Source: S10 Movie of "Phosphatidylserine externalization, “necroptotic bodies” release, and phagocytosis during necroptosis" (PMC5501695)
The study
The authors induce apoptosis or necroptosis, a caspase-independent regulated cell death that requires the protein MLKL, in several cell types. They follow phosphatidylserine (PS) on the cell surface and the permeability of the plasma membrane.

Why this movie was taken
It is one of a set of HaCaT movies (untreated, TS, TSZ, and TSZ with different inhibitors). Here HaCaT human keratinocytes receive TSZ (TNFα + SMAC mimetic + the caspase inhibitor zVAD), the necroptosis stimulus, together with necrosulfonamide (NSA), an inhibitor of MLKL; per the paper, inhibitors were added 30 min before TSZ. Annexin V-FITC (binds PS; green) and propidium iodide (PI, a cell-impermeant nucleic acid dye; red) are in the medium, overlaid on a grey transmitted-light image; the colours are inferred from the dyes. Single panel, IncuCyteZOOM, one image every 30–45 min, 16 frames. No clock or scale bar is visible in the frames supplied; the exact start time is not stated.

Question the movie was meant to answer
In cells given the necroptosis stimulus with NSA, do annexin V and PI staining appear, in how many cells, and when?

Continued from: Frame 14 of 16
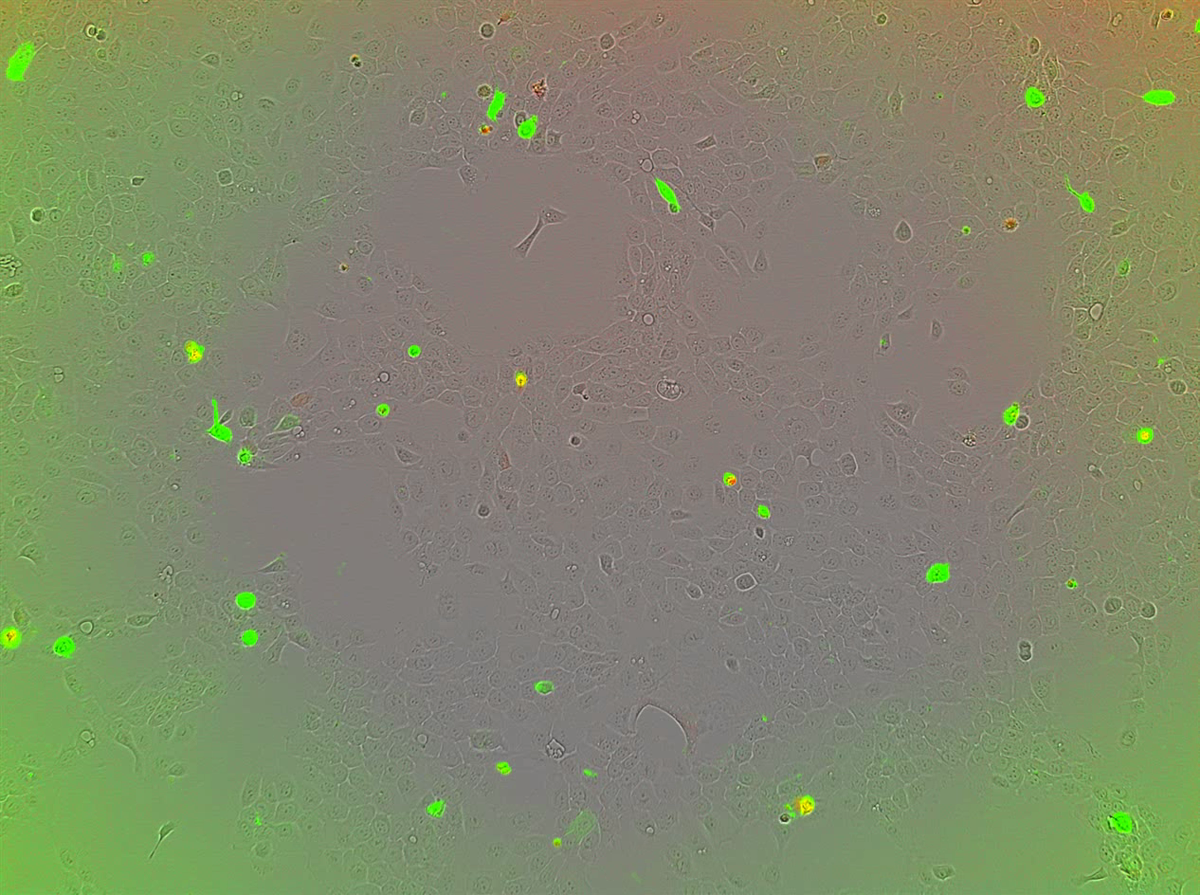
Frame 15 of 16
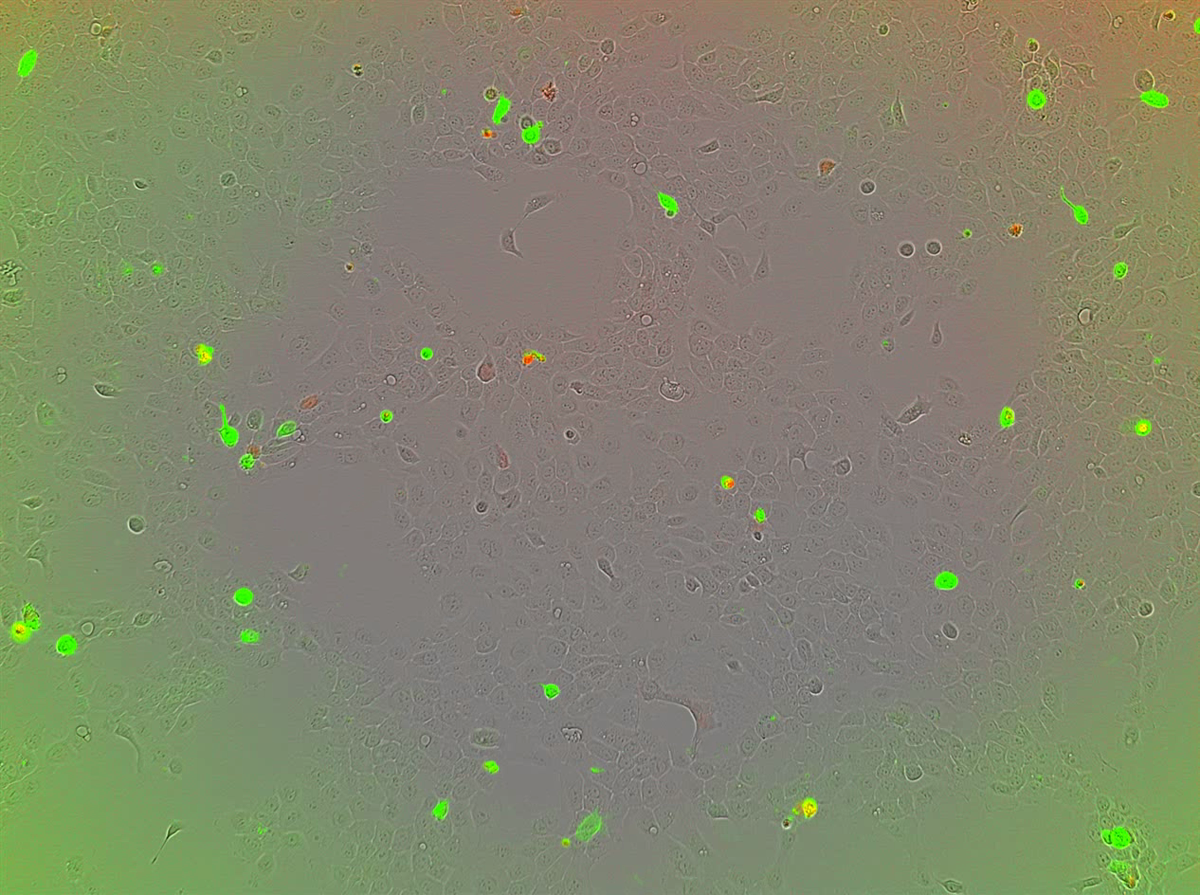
Leakage is now advancing in two kinds of cell. In one of the two small round annexin V-positive keratinocytes, a faint central PI spot that had been building for several intervals becomes distinct, while the other still excludes PI; entry here is gradual rather than a sudden rupture. A contracted annexin V-positive cell beside a gap also strengthens a probable PI spot. In several cells with little annexin V, including two flat cells and the small dark one, the PI tint deepens, so the PS-first order is not universal. At one field margin, a nearly unlabelled cell becomes patchily annexin V-positive and blebbed, with possible PI, within one interval, too fast to order the two steps.

PS exposure strengthens in a spread cell near the lower margin and in an outlined cell by the gap beside the tailed cell. The triangular cell goes the other way: after rounding into a bright body it now carries a dimmer, broken label without PI, as if shedding or losing its PS-rich membrane or being broken up.

Most of the sheet stays unlabelled, and a cell in the gap appears to become two round cells, probably by mitosis. Delayed, sparse leakage could come from incomplete MLKL inhibition or secondary lysis after apoptosis, but untreated cells leak at least as often, so background death is enough to explain it.

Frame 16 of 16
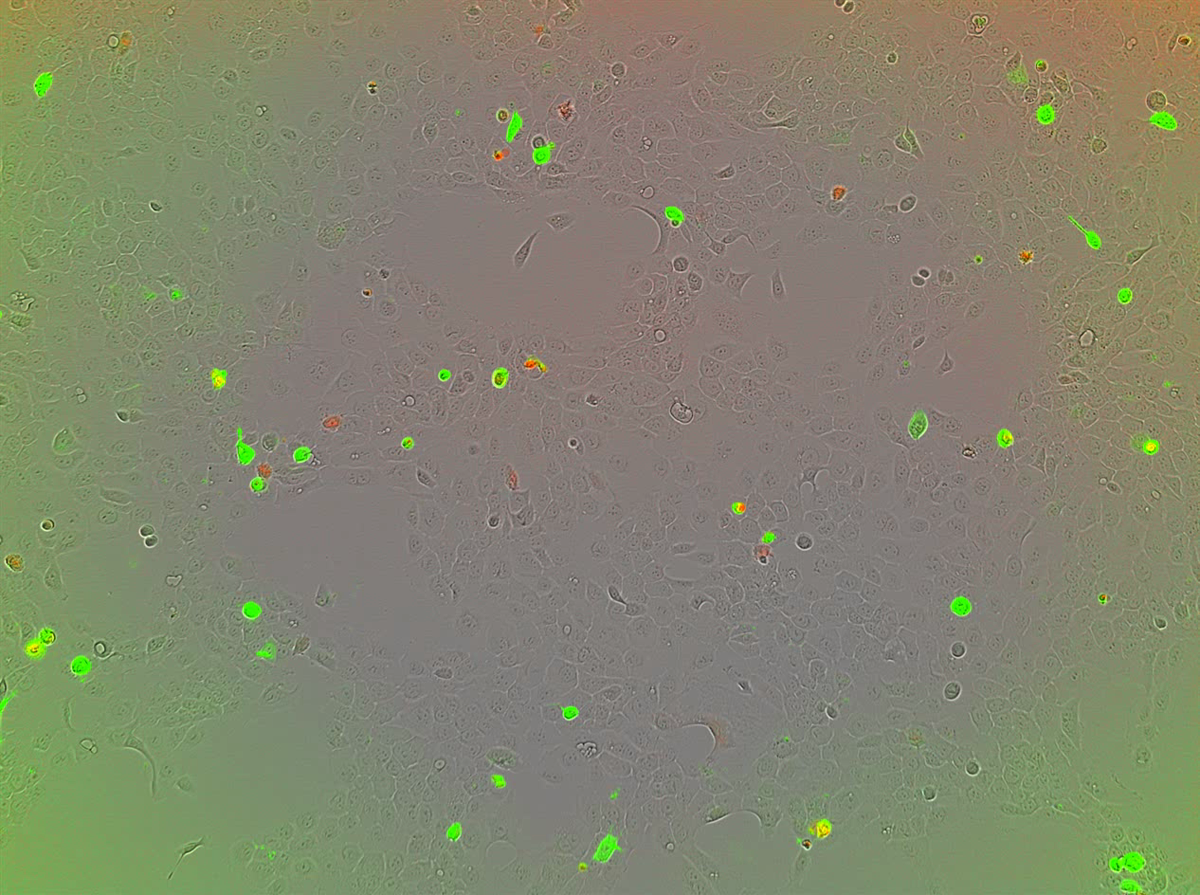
Membrane leakage gains more than PS exposure over the last interval. Strongly annexin V-positive cells barely increase, while PI-positive cells rise to about twenty. PI strengthens in at least four cells with little annexin V, flat or shrunken, and a dark, contracted cell at a field margin also shows it, supporting a route to leakage without prior strong PS exposure, or one in which PS-rich membrane has already been lost.

Annexin V still appears in new cells. A teardrop-shaped cell beside the old PI-positive debris rounds up and gains an annexin V rim and a PI-like centre within the same interval; it had already contracted, so shrinkage can precede detectable PS, and its label may partly be annexin V entering through a leaky membrane. A cell by a gap draws in its processes and becomes annexin V-positive without PI, and another annexin V-positive cell rounds into a compact body, also without clear PI. The triangular cell's label shrinks further, and the second small round cell still excludes PI.

A round cell becomes a touching pair, probably by mitosis, and most of the sheet stays unlabelled. The companion movies set the scale: untreated cells end with about as many annexin V-positive cells and no less PI, while TSZ without NSA labels several times more. NSA therefore appears to remove most TSZ-induced death, leaving roughly the background level.

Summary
TSZ steers TNF signalling towards RIPK1–RIPK3 and, from other work, MLKL, which drives both PS exposure and later membrane damage, so NSA should limit both [PMC6551822]. Times count from frame 1, using 30–45 min per interval. At first the HaCaT sheet is almost entirely viable, with about four PI-positive cells or clumps. By frame 5 (2–3 h) scattered keratinocytes expose PS, mostly without PI. Recruitment rises around frame 9 (4–6 h) and continues to frame 16 (7.5–11 h), when a few dozen cells bind annexin V.

In many cells that can be followed, annexin V appears first, often while the cell is still spread. The cell then contracts, and PI enters only some of them, after about three to eight intervals in the clearest cases. In others both dyes arrive too close together to order, and some take up PI with little annexin V. Most of the sheet remains flat and unlabelled, and apparent divisions continue. Untreated cells die at about the same rate and in much the same way, so most of this death is probably background rather than escape from NSA.

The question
Yes, both stains appear, but in a minority of cells. Strong annexin V grows from two or three spots (frame 1) to about nine cells (frame 5), roughly twenty (frame 11) and about 35 (frame 16). PI rises from about four cells or clumps to about ten (frame 11) and about twenty (frame 16), some faint. New leakage is clear at frames 4, 9 and 11, and several cells gain PI from frame 13 to the end.

The companion movies, counted in the same way, put this in context. Untreated cells end with about 34 annexin V and 34 PI objects. TSZ without NSA has about 190 annexin V objects by frame 9 and about 240 by the end, with around 300 PI objects. NSA thus holds TSZ-treated cells close to the untreated level, roughly sevenfold below TSZ for annexin V. Each condition is one field, not matched for cell number, and debris, merging cells and bright edges make counts approximate. The movie does not show whether MLKL causes any of the remaining death.

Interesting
1. The course from PS exposure to leakage varies widely. One compact cell leaks about three intervals after strong labelling; a cell labelled from frame 1 leaks at frame 9; a small round cell builds a central PI spot gradually, distinct by frame 15; another excludes PI to the end. Death mode, membrane repair or residual MLKL activity may differ between cells, and untreated cells also show variable leakage. Confidence in the variation is high, in its cause low. Test: single-cell tracking with MLKL knockout, NSA doses and a caspase reporter.

2. Several cells show PI with little annexin V, mainly from frame 13. Their PI deepens over two or three intervals. Their membranes may fail without prior strong PS exposure, or PS-rich membrane may have been lost. An early small dark body (frames 4–5) looks similar but may be debris. Confidence is moderate. Test: faster imaging with a second viability dye and a genetically encoded PS sensor.

3. Three annexin V-positive cells lose label without obvious PI: two neighbours from frame 12 and the triangular cell from frame 15. They may shed or re-internalise PS, recover, or be cleared by neighbours; in other work NSA could rescue cells that already exposed PS [PMC6551822]. Confidence is low, because detachment or focus change is possible. Test: confocal tracking with a membrane label, ESCRT-III depletion and long-term survival.

